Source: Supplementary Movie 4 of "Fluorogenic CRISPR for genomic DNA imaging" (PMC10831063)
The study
The authors build a CRISPR-based tool (fCRISPR) for labelling chosen genomic DNA sites in living human cells, and compare it with existing CRISPR labelling systems, including for following how the sites move.

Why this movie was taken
It is one of three movies comparing labelling systems on the same target, and shows one of the existing systems. Living cells (U2OS human osteosarcoma cells in the paper's main Chromosome 3 tracking; the line is not restated for this movie) express dCas9, a guide RNA carrying MS2 hairpins and aimed at a Chromosome 3 site, and GFP fused to MS2 coat protein (MCP-GFP, green), which binds the hairpins. MCP-GFP fluoresces whether or not it is bound. Single panel, spinning-disk confocal, 128 images 117 ms apart (about 15 s), displayed at 20 frames/s. The opening carries a title over the image; a clock in seconds is printed bottom left later on, reading 15 sec at the end. The length of the scale bar (bottom right) is not stated in the available text.

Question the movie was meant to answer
With this labelling system, how visible are the Chromosome 3 sites, and how, if at all, do they move over several seconds?

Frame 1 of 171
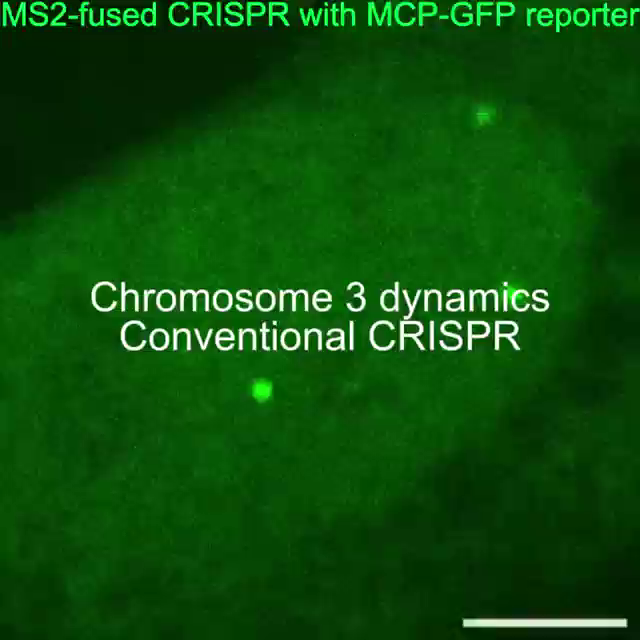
In this nucleus, dCas9 and its guide RNA hold a fluorescent tag on a chosen stretch of Chromosome 3. The guide finds its matching DNA, dCas9 opens and grips it without cutting, and the guide's MS2 hairpins recruit MCP-GFP. Sites labelled this way are usually repetitive, so many complexes crowd together and become visible as one focus. In interphase cells generally, such a locus jiggles under thermal and ATP-dependent forces but is restrained by the chromatin fibre and its surroundings. The recording will test whether these sites stand out and how far they move over about 15 seconds.

At the start, MCP-GFP is concentrated in one compact, bright focus in the interior of what is probably the nucleus, and in a dimmer one near its border; a third seems to lie beneath the title. Three foci would fit the extra chromosome copies common in U2OS cells, if that is the line here. The unequal brightness may reflect different repeat number, guide occupancy or depth in the focal plane. Between the foci, a smooth haze fills the nucleus: MCP-GFP not concentrated at the target, which glows even when unbound and so lowers the contrast of the weaker sites. One frame says nothing yet about motion.

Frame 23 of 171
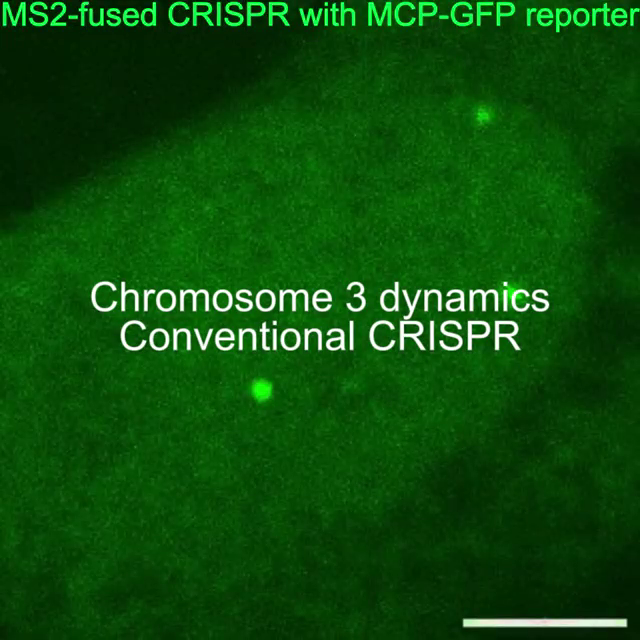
The labelled Chromosome 3 sites show no change: the bright interior focus, the dimmer one near the nuclear border and the probable third beneath the title all keep their places and relative brightness. This stillness probably says nothing about chromatin restraint. No clock is running yet, and the movie has 43 more frames than the 128 recorded images, so the title most likely sits over a single held image rather than elapsed time in the living cell. The foci therefore cannot yet be used to judge locus movement, or how stably the dCas9 complexes and MCP-GFP stay on the DNA.

The nuclear haze of MCP-GFP now looks grainier than the "smooth" haze I described at first, but that is probably video compression settling, not the reporter redistributing or gathering at new sites.

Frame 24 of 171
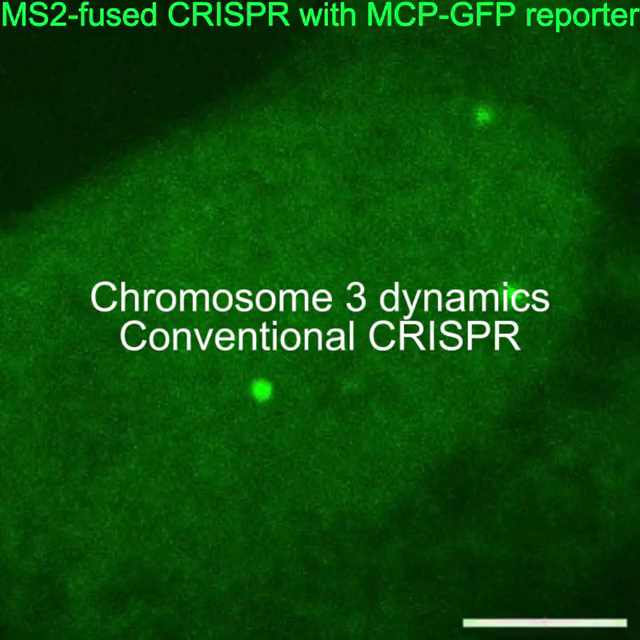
The labelled Chromosome 3 sites and the surrounding MCP-GFP haze do not visibly change over this single frame: all three foci, including the one partly covered by the title, hold the same place, shape and relative brightness. Even the fine grain of the haze repeats almost unchanged. In a live recording, freely diffusing MCP-GFP and photon noise would redraw that grain in every new image, so its persistence supports the earlier reading that one image is being held under the title. The stillness therefore measures neither the restraint of the chromatin nor the time the dCas9 complexes stay on their target; locus motion can be judged only once the clock starts.

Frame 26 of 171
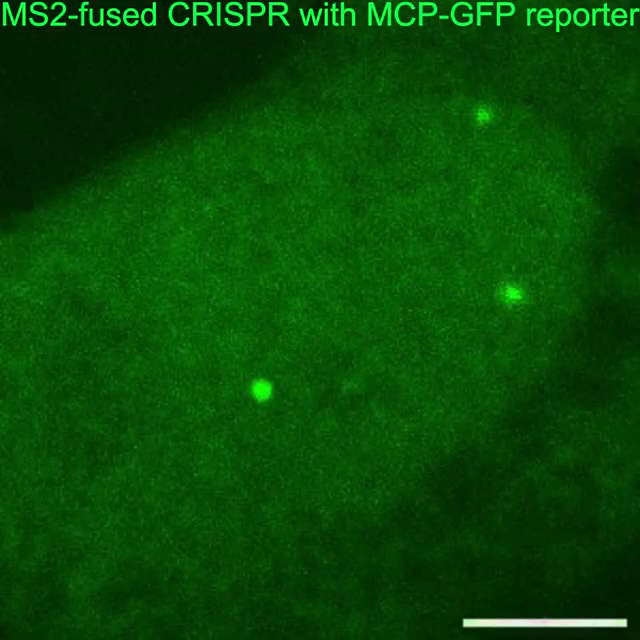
Three labelled Chromosome 3 sites can now be counted in this nucleus: lifting the title uncovers the third focus in full, so MCP-GFP was already gathered there and no new site has formed. This firms up the count that was only probable at the start and still fits an extra chromosome copy, though a focus out of the focal plane could be missed.

The third locus lies toward the same end of the nucleus as the dim one. It is brighter than that one, but less compact than the interior focus. Its slightly drawn-out shape could come from an extended repeat array, closely spaced sister copies after replication, or simply a little defocus; one image cannot separate these.

None of the three loci has visibly shifted, and the haze grain is almost unchanged. With no clock showing, this is probably still the held image, so chromatin motion remains untested.

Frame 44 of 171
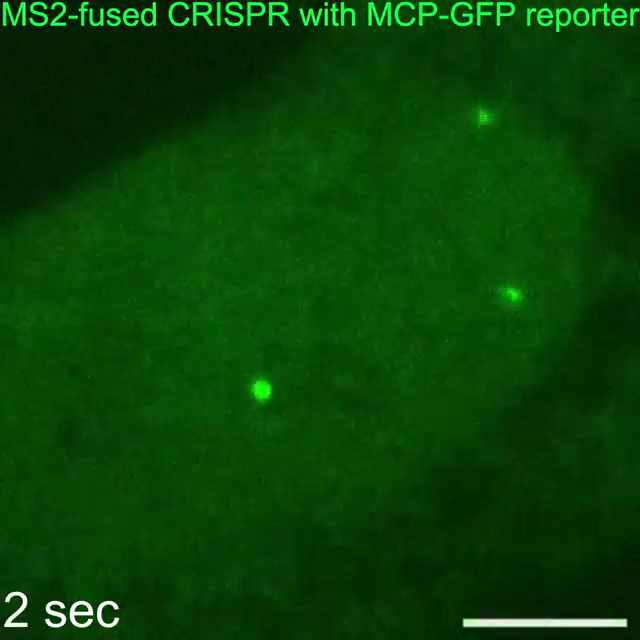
With the clock now running, the three Chromosome 3 loci stay in their own small territories: over about 2 seconds none travels as far as the width of its own focus. The dim locus near the nuclear border moves most. It first edges slightly outward, then shifts about a third of its width into the nucleus. The interior locus makes a smaller excursion, about a sixth of its width, and largely returns, while the drawn-out one hardly moves. Because the loci do not shift together, whole-nucleus drift is a poor explanation. The dim locus's step builds up over many images and is several times the image-to-image scatter of its position, so local chromatin jiggling is more likely than noise.

All three sites remain visible, so enough dCas9–guide complexes and MCP-GFP stay at each target, even if individual molecules exchange. The nuclear haze and the two weaker foci look dimmer, which may be early GFP bleaching, but video compression is also smoothing the grain. The haze's rounded edge is clearer, with weaker signal beyond, strengthening its identification as the nucleus.

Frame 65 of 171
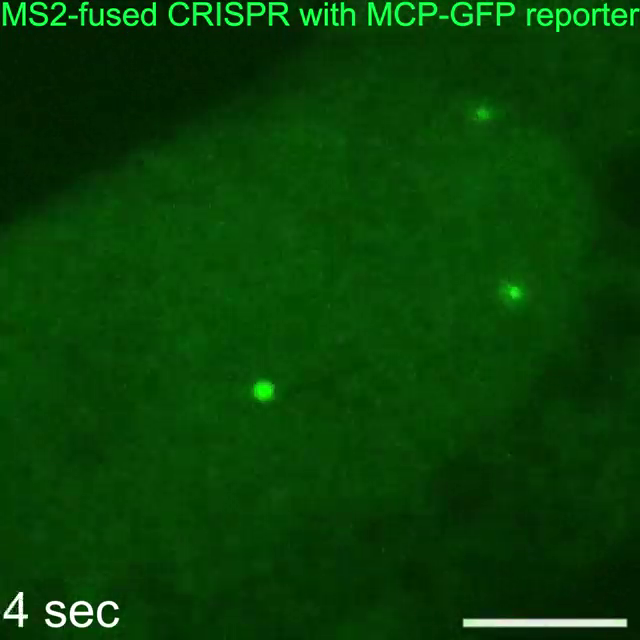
The Chromosome 3 loci keep jiggling in place over the next 2 seconds, and the dim one near the nuclear border is the most mobile. It steps slightly toward the border, falls back, then edges outward again, always within about a quarter of its own width. The other two loci shift by no more than about a seventh and do not share these steps, so whole-nucleus movement still explains little. A reversing path fits chromatin pushed by thermal and perhaps ATP-dependent forces but held by its fibre and neighbours.

The sharpest change is in brightness: between the clock readings of 3 and 4 seconds the dim focus loses about a third of its signal within roughly half a second, and it stays at the lower level. The drawn-out focus holds through that drop and dims only slightly just afterwards. General bleaching would not act so abruptly at one site, so the locus has probably slipped partly out of the focal plane; loss of dCas9 or MCP-GFP there is also possible. The MCP-GFP haze brightens again just after my last note, then falls steadily by about a fifth, so GFP bleaching is now likely. The interior focus stays bright, but its core is saturated in the display and cannot report loss.

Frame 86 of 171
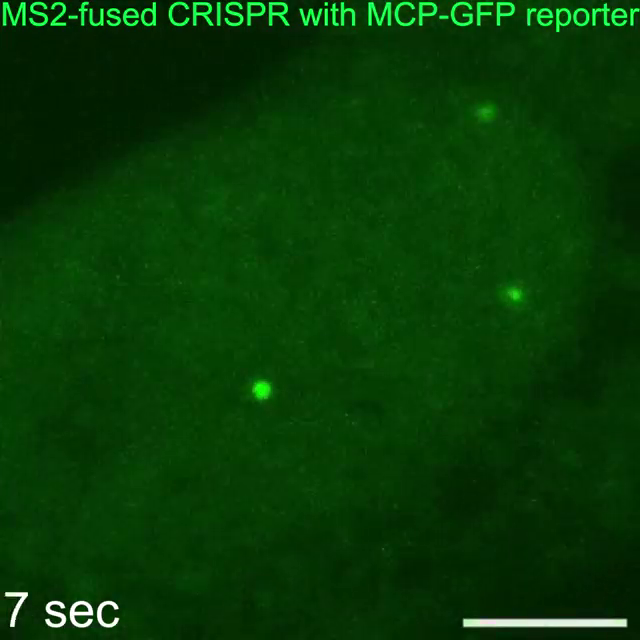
The three Chromosome 3 loci continue to jiggle within small territories, and by 7 seconds none has travelled as far as its own width. The dim locus again moves most: it dips slightly into the nucleus midway, then in about a second shifts roughly a third of its width outward and along the border, ending slightly nearer the border than where it began. The interior locus steps about a fifth of its width away from the other two soon after 4 seconds and stays there, while the drawn-out one moves slightly the other way, so the nucleus is not simply drifting. Repeated reversals strengthen the case for confined chromatin motion, and the larger steps exceed the scatter between successive images.

The dim focus nearly sinks into the haze at about 6 seconds, but only in a single image, and the drawn-out focus dips with it. That flicker is probably noise or compression rather than an event at the DNA. The dim focus otherwise stays at the reduced level it reached earlier, so that loss has not reversed.

The nuclear haze of MCP-GFP dims further by about a fifth, and the drawn-out focus fades with it, which fits GFP bleaching. The interior focus shows little loss because its core is still saturated.

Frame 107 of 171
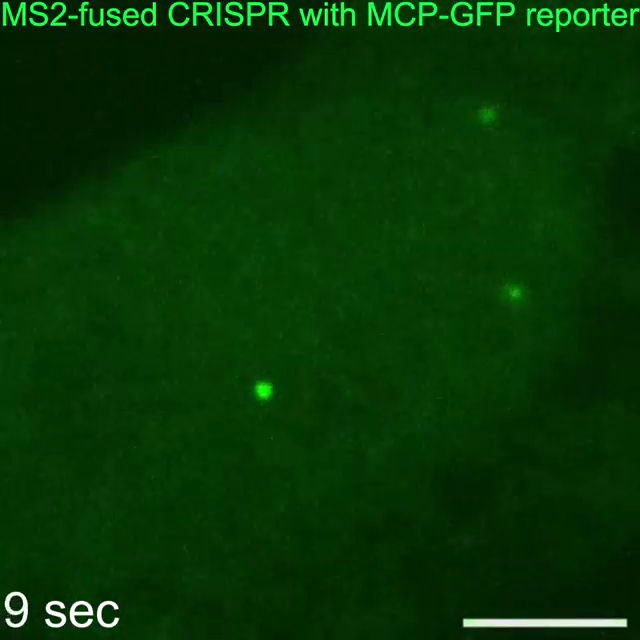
The three Chromosome 3 loci remain confined, but the dim one near the nuclear border is still clearly the most mobile. Between about 7 and 8 seconds it moves more than a third of its width into the nucleus, then shifts back along the border by 9, so its start and end points understate its path. The drawn-out locus ends slightly closer to it, and the interior one drifts by only about an eighth of its width. These unequal steps fit each chromatin segment jiggling on its own tether, and the dim locus's excursion is too large and sustained for noise to account for much of it.

Brightness also changes. The drawn-out focus gradually loses its bright core, fading by about a quarter to a third, and now barely outshines the dim one, as the nuclear haze falls by about a sixth. The haze's continued decline makes GFP bleaching more convincing, but bleaching alone would not explain why this focus fades more than the dim one, which roughly keeps pace with the haze. A slight move out of focus may contribute; loss of dCas9 or MCP-GFP there remains possible.

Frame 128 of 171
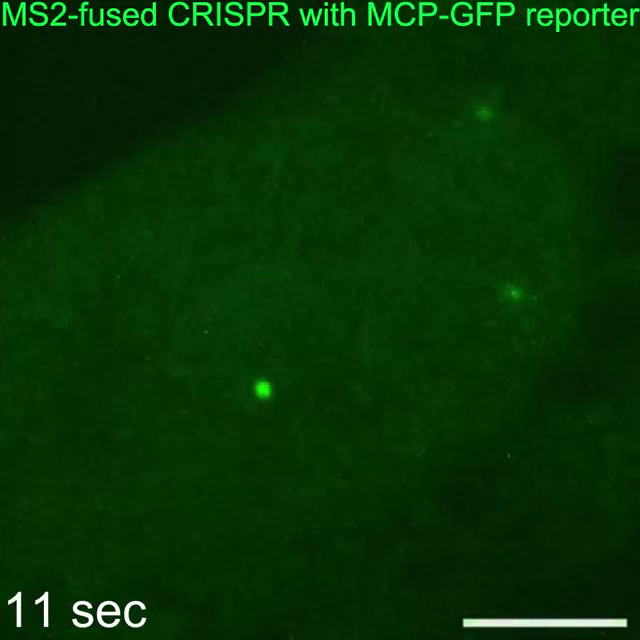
The Chromosome 3 loci stay confined, but the interior locus now makes its largest excursion so far. From about 9 to 10 seconds it moves nearly a third of its width toward the dim locus, then recovers more than half of that distance by 11. Over the same second the dim locus shifts about a quarter of its width, approximately along the border and partly away from the interior one, and remains there until 11 seconds. The drawn-out locus only wavers. The outline of the nuclear haze does not move with either step, so this is not the whole nucleus drifting. The interior focus is bright enough to place well, so its out-and-back path is good evidence for a chromatin segment moving within the slack of its fibre.

The nuclear MCP-GFP haze and both weak foci fade further, each by roughly a fifth to a quarter. The drawn-out focus no longer dims faster than its neighbour, which weakens the case for selective loss of dCas9 or MCP-GFP there and favours general GFP bleaching, with small focal shifts. All three sites still stand out, the weaker two less brightly than before but falling roughly in step with the haze around them.

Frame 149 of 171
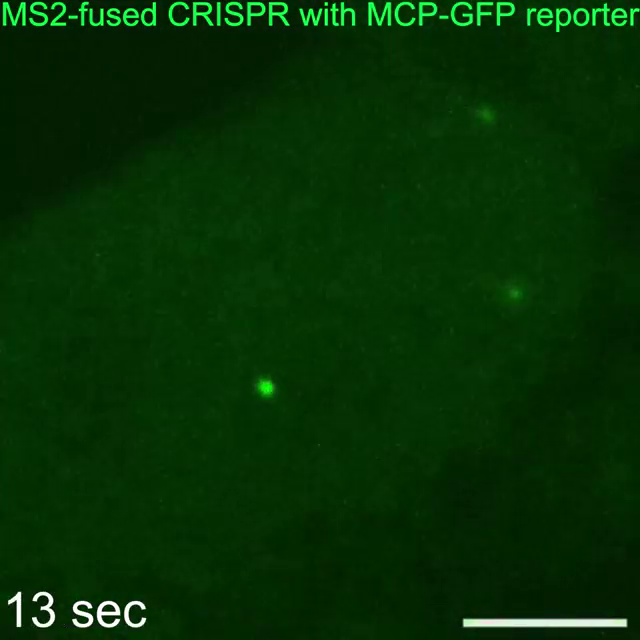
The Chromosome 3 loci stay confined, and two of them make separate excursions. The dim locus near the border moves first and farthest: between 11 and 12 seconds it shifts about a third of its width into the nucleus, stays there until about 13, then falls back most of the way toward the border. The interior locus holds nearly still during that move, then from about 13 seconds shifts roughly a quarter of its width toward the other two. The drawn-out locus hardly moves. The differing timing favours local chromatin jiggling, and the outline of the nuclear haze shows no matching jump, so nuclear drift can contribute little. Because the interior focus is bright and compact, localisation error is a poor explanation for its step.

The MCP-GFP haze and both weak foci fade further, in keeping with GFP bleaching. The interior focus looks slightly smaller as less of its core saturates the display, so it is losing signal too. All three sites remain labelled.

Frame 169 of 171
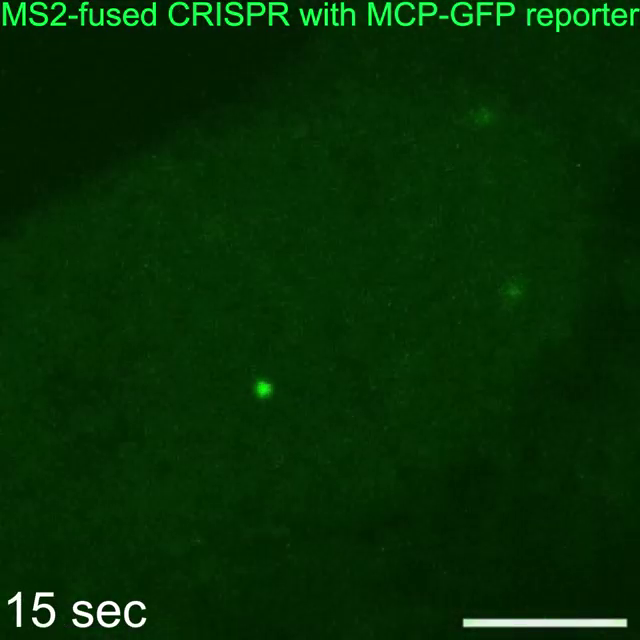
The Chromosome 3 loci finish the recording still confined. The interior locus now reverses its last step: at about 14 seconds it shifts back, away from the other two loci, by roughly a quarter of its width and stays there until 15 seconds. Such a return fits a chromatin segment held within the slack of its own fibre. The other two also end displaced slightly in that general direction, but the outline of the nuclear haze moves far less, so a shared nuclear movement could explain only a small part.

Both weaker foci continue to fade, ending at about a quarter to a third of their starting signal, close to the third that remains of the nuclear MCP-GFP haze. They are faint in absolute terms but still stand clearly above the haze. GFP bleaching therefore explains most of the loss; slight defocus or some loss of dCas9 or MCP-GFP cannot be excluded. The interior focus still looks bright, but its core was saturated for most of the recording, and its unsaturated rim has dimmed nearly as much as the haze. Over about 15 seconds, then, this system keeps three sites detectable and followable, the brightest most precisely, against unbound MCP-GFP that glows too.

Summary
This nucleus carries three labelled Chromosome 3 loci. dCas9 and its guide RNA hold MS2 hairpins at the DNA, and the hairpins gather MCP-GFP into foci. MCP-GFP not concentrated there fills the nucleus with haze. The opening (frames 1–26) is one held image, so it carries no motion information.

Once the clock runs, each locus stays within a territory smaller than its own focus for about 15 seconds. The dim locus near the nuclear border is the most mobile throughout, repeatedly stepping a quarter to a third of its width and ranging over about half of it. The interior locus makes two out-and-back excursions of about a quarter to a third of its width, at 9–11 and 13–14 seconds. The drawn-out locus moves least. These unequal, reversing steps fit chromatin jiggling on a restraining fibre; the outline of the nuclear haze shows no matching jumps. The haze falls to about a third of its starting signal and the two weaker foci to about a quarter to a third, mainly from GFP bleaching. The dim focus takes an abrupt loss of about a third near 4 seconds, probably by moving out of focus. The interior focus looks persistent mostly because its core is saturated in the display.

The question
The movie answers partly. Visibility is clear within this one nucleus: all three loci are detectable to the end. The interior one stands far above the MCP-GFP haze, and the other two grow faint but keep much of their contrast, because the haze fades with them. On motion, no locus travels as far as its own width, so large directed movement in the image plane is excluded over 15 seconds. Local jiggling is well supported: the larger steps are several times the image-to-image scatter, and the loci do not move together. The authors' supplement reports a similar diffusion coefficient for this system (2.0 × 10⁻³ μm²/s), fCRISPR (1.85 × 10⁻³) and dCas9-GFP (2.2 × 10⁻³). In the companion movies, the fCRISPR nucleus shows three foci with almost no haze, while the dCas9-GFP nucleus has a haze like this one. One cell each, with different display settings, cannot rank the systems.

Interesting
1. The three loci differ in brightness from the start. The chromosome copies may differ in repeat number or guide access, or simply in depth. MS2-tagged guides can also form foci away from the target, even without dCas9 (PMC5863892), so the identity of each focus rests on the authors' legend. Confidence is high in the difference, low in its cause. Z-stacks would test depth; DNA FISH would test identity and long-read sequencing repeat number.

2. The weaker foci fade nearly in step with the haze, which points to bleaching of a common MCP-GFP pool. The rim of the interior focus, which is not saturated, fades almost as much, so a molecular difference between sites is not needed. The abrupt drop at the dim locus is the exception. Confidence in bleaching is high, and low in the cause of that drop. Unsaturated z-stacks at lower laser dose, then FRAP of MCP-GFP and tagged dCas9 at each locus, would separate focus from binding.

3. The locus near the border is the most mobile, although peripheral nucleosomes are on average less mobile. In U2OS cells, however, tracked Chromosome 19 loci showed little or no link between mobility and radial position (PMC10022681). This locus may not be attached to the lamina. Its faintness adds some error, but too little to produce the excess. Confidence is moderate in the difference, low in the cause. A lamin marker, many cells and fixed-cell error measurements at matched brightness would test this.

